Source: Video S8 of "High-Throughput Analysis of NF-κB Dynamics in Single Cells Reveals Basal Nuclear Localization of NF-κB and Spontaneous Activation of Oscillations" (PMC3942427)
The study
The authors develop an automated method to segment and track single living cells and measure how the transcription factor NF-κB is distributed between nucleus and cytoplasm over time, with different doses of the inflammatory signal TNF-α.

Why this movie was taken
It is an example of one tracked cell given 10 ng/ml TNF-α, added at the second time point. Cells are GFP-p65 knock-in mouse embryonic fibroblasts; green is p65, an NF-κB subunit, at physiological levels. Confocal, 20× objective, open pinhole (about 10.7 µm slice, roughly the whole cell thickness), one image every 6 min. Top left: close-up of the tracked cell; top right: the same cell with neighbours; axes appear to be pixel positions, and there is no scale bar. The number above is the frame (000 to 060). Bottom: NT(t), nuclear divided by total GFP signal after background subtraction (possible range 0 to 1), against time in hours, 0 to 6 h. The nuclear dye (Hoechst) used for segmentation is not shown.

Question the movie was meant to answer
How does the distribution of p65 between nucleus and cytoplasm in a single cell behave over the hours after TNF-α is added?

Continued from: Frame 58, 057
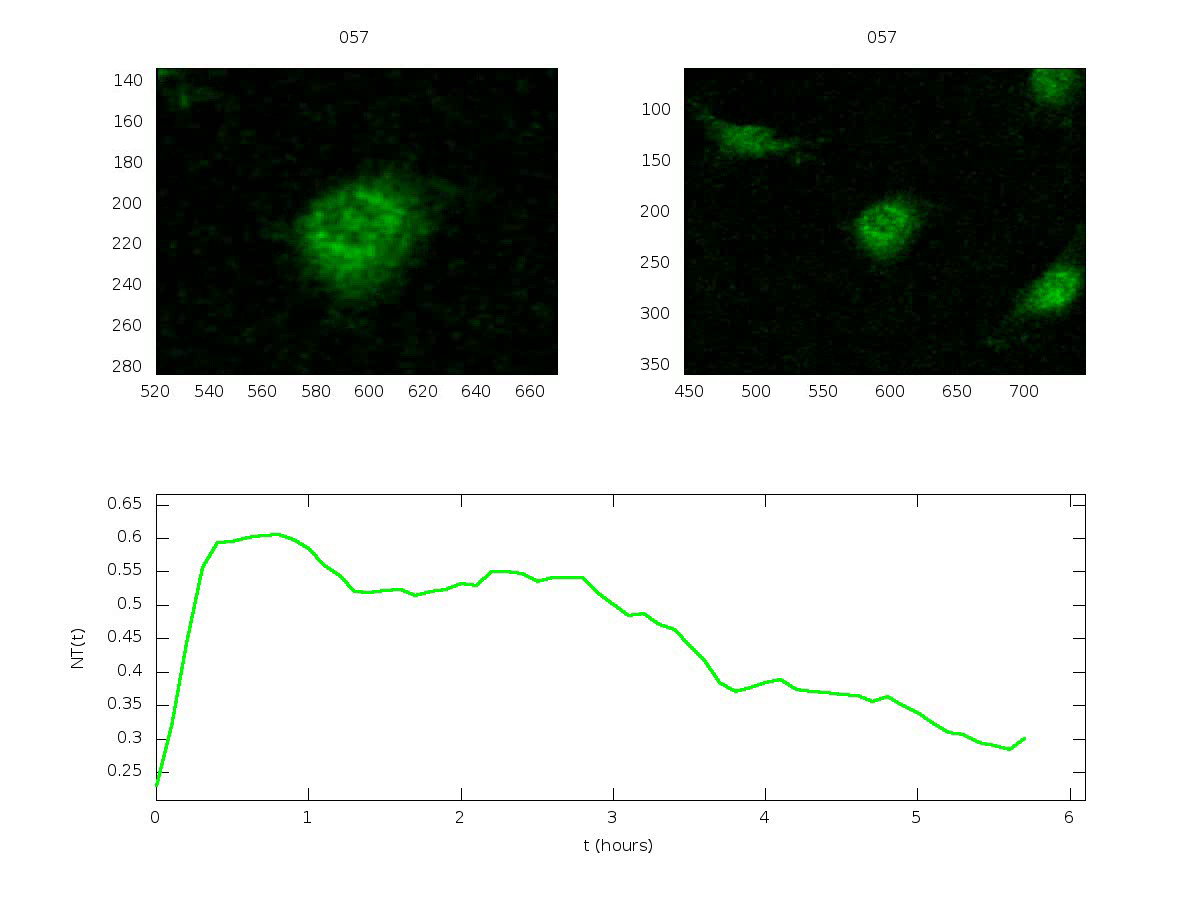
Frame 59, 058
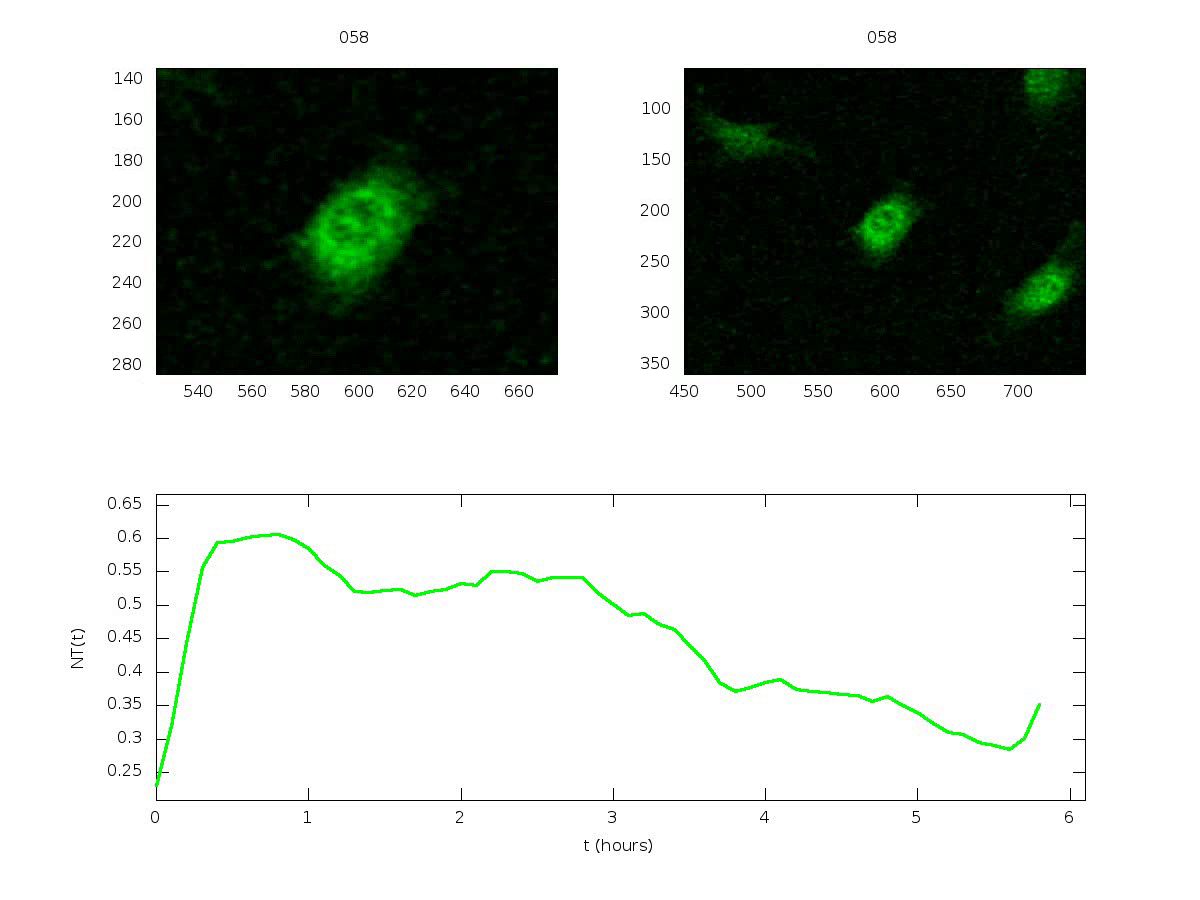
The tracked fibroblast's NT rises sharply, but its p65 does not visibly move into the nucleus. NT jumps from about 0.30 to 0.35 some 342 minutes after TNF-α, its largest upward step since the initial entry. Over two steps it regains nearly a fifth of the initial rise, undoing about an hour of decline.

The image argues against strong import: a bright oval rim of GFP-p65 now surrounds a dimmer, patchy centre more clearly than in the previous images, where a refilling nucleus should become the brightest part. The cell body has also narrowed, losing about 14% of its visible area. If p65 is nearly even and the nucleus keeps its size, that alone would raise NT by about the amount seen. Outline and nuclear segmentation are uncertain, so a weak third entry, with residual IKK activity freeing p65 as IκBα synthesis falls, remains possible.

The brighter neighbour shows a similar patchy centre, while the dimmer one stays without a nuclear peak, so re-entry is not clearly shared.

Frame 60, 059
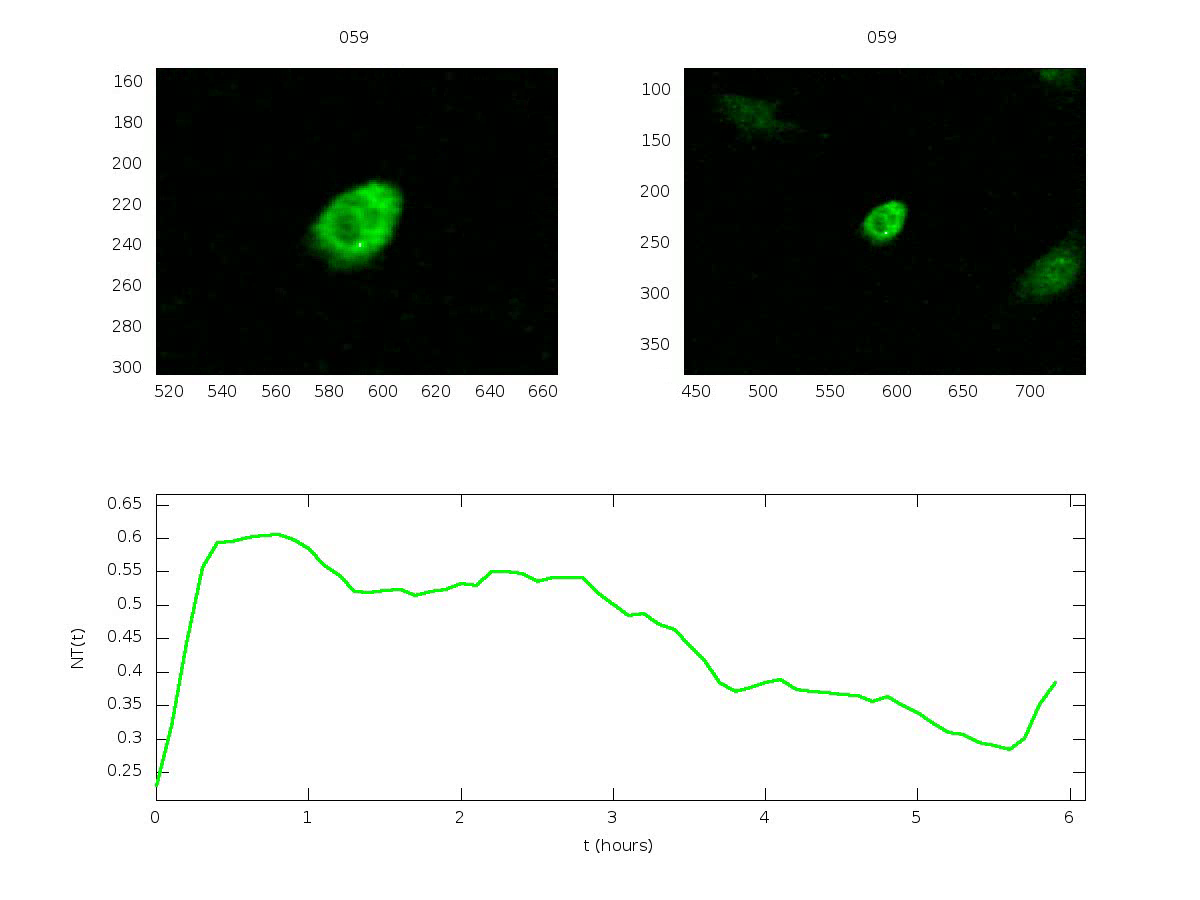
The tracked fibroblast is rounding up, which makes a third entry of NF-κB a still weaker explanation for its rising NT. In six minutes the visible area of its cell body shrinks by nearly half, its faint margins disappear, and GFP-p65 forms a dense, sharply bounded mass. Inside are a dark round area with a faint ring-like texture and a smaller, dimmer patch beside it, rather than a bright nucleus.

NT still climbs from about 0.35 to 0.385 some 348 minutes after TNF-α, recovering over a quarter of the initial rise across three steps. Rounding probably stacks cytoplasm above and below the nucleus, so more cytoplasmic p65 is counted as nuclear. Some import remains possible.

Rounding could precede division or reflect detachment or early death. In another movie of this study, a TNF-α-treated cell contracted just as abruptly, with a dark nucleus inside, and divided about 55 minutes later, whereas dying cells became lobed and blebbed. This smooth body looks more like the dividing one, but without the DNA signal the dark areas could be nucleus, nucleoli or vacuoles. The neighbours stay spread, without nuclear peaks, so this change belongs to one cell.

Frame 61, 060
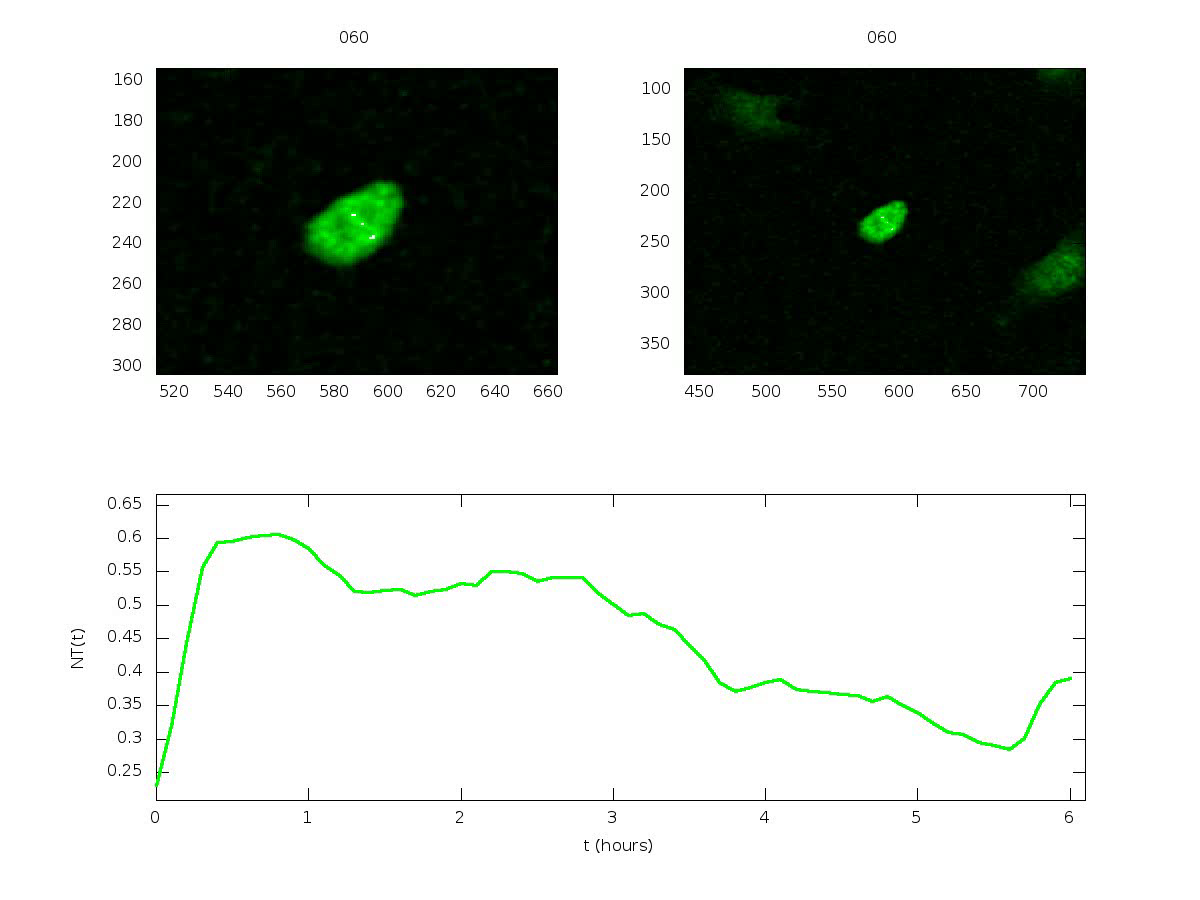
The tracked fibroblast has stopped contracting, and its NT levels off with it, edging only from about 0.385 to 0.39 some 354 minutes after TNF-α. That fits the idea that the shape change, more than import, drove the late rise, though a brief import that has now rebalanced is not excluded.

Inside the compact cell, the dark round area loses its ring-like edge and GFP-p65 becomes more even, with small dim patches. Had a dark nucleus simply refilled, NT should have risen more, unless the segmented nuclear area shrank. Nuclear envelope breakdown before division could mix the compartments and make NT hard to interpret; the dividing cell in the study's segmentation movie likewise lost its dark nucleus while rounded, before it split. The surface is smooth, without the blebs of that movie's dying cells, so division is the likelier reading. Cell movement, focus or early death could also blur the boundary, and the DNA signal is not shown to decide.

The neighbours stay spread and diffuse, without nuclear peaks. Over six hours, this cell shows one strong entry, a shallow second rise and a stepwise return toward rest, but no convincing third entry.

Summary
Resting fibroblasts hold NF-κB in the cytoplasm, and the tracked cell starts with GFP-p65 around a dark nucleus (NT about 0.23). From other work, TNF-α activates IKK, which triggers IκBα breakdown and frees p65 to enter the nucleus; p65 then switches on IκBα and A20, which oppose it. Here p65 moves into the nucleus within about 20 minutes of TNF-α and peaks near 40 minutes (NT about 0.605). It partly leaves by about 95 minutes (0.515), returns weakly by about 130 minutes (0.55), then leaves more deeply between roughly 160 and 220 minutes (0.37). After a pause, it drifts to 0.285 by 330 minutes, undoing about 85% of the first rise, while a dimmer centre with a broken bright rim reappears. Newly made IκBα probably drives each exit, with residual IKK activity delaying full clearance; neither was imaged. In the last 24 minutes NT climbs to 0.39 while the cell narrows and then contracts into a dense body without a bright nucleus, so this rise is probably largely geometric.

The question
After TNF-α, p65 in this cell enters the nucleus quickly, holds near its peak for about 25 minutes, and then returns to the cytoplasm in steps, with more than half the signal still nuclear until nearly three hours after TNF-α. A shallow second rise interrupts the return, so the behaviour is dynamic and damped, rather than a sustained switch or a regular oscillation. The movie answers the question partly. Entry is clear in frames 000–004 and the plateau and first exit in 004–016, while the larger second exit in 028–038 is well supported by NT. The second rise (about 017–024) is small, and the final rise (056–060) cannot be separated from the shape change. Other movies of the study show the range: a cell given the same dose fell from about 0.54 almost to its starting level by 1.3 hours and rose again to about 0.39, and an untreated cell stayed near 0.12–0.2 for most of six hours before activating spontaneously. Single selected cells cannot show what is typical.

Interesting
First, the tracked cell contracts sharply around frames 058–059, becoming compact and bright while its neighbours stay spread. It is probably preparing to divide: a cell in the study's segmentation movie contracted similarly and split about 55 minutes later, while dying cells there blebbed. I am confident of the contraction but less so of its cause; Hoechst, a membrane marker, a caspase reporter and longer imaging would test it.

Second, three cells enter nearly together but leave on different schedules, and one neighbour shows a stronger second entry. The dimmer neighbour brightens centrally only briefly, near 95 minutes, which may be a weak second entry. They may differ in IκBα or A20 production or in IKK activity. I am fairly confident of the differing exits, less so of the causes; reporters for IκBα and IKK activity alongside p65 in many cells would test this.

Third, the tracked cell's second exit is deeper than its first. Inhibitors may have accumulated, or TNF-α signalling may have weakened. The fall is well supported, though changes in cell shape add some uncertainty. Constant TNF-α flow, A20 loss and nuclear-volume measurements would separate these explanations.

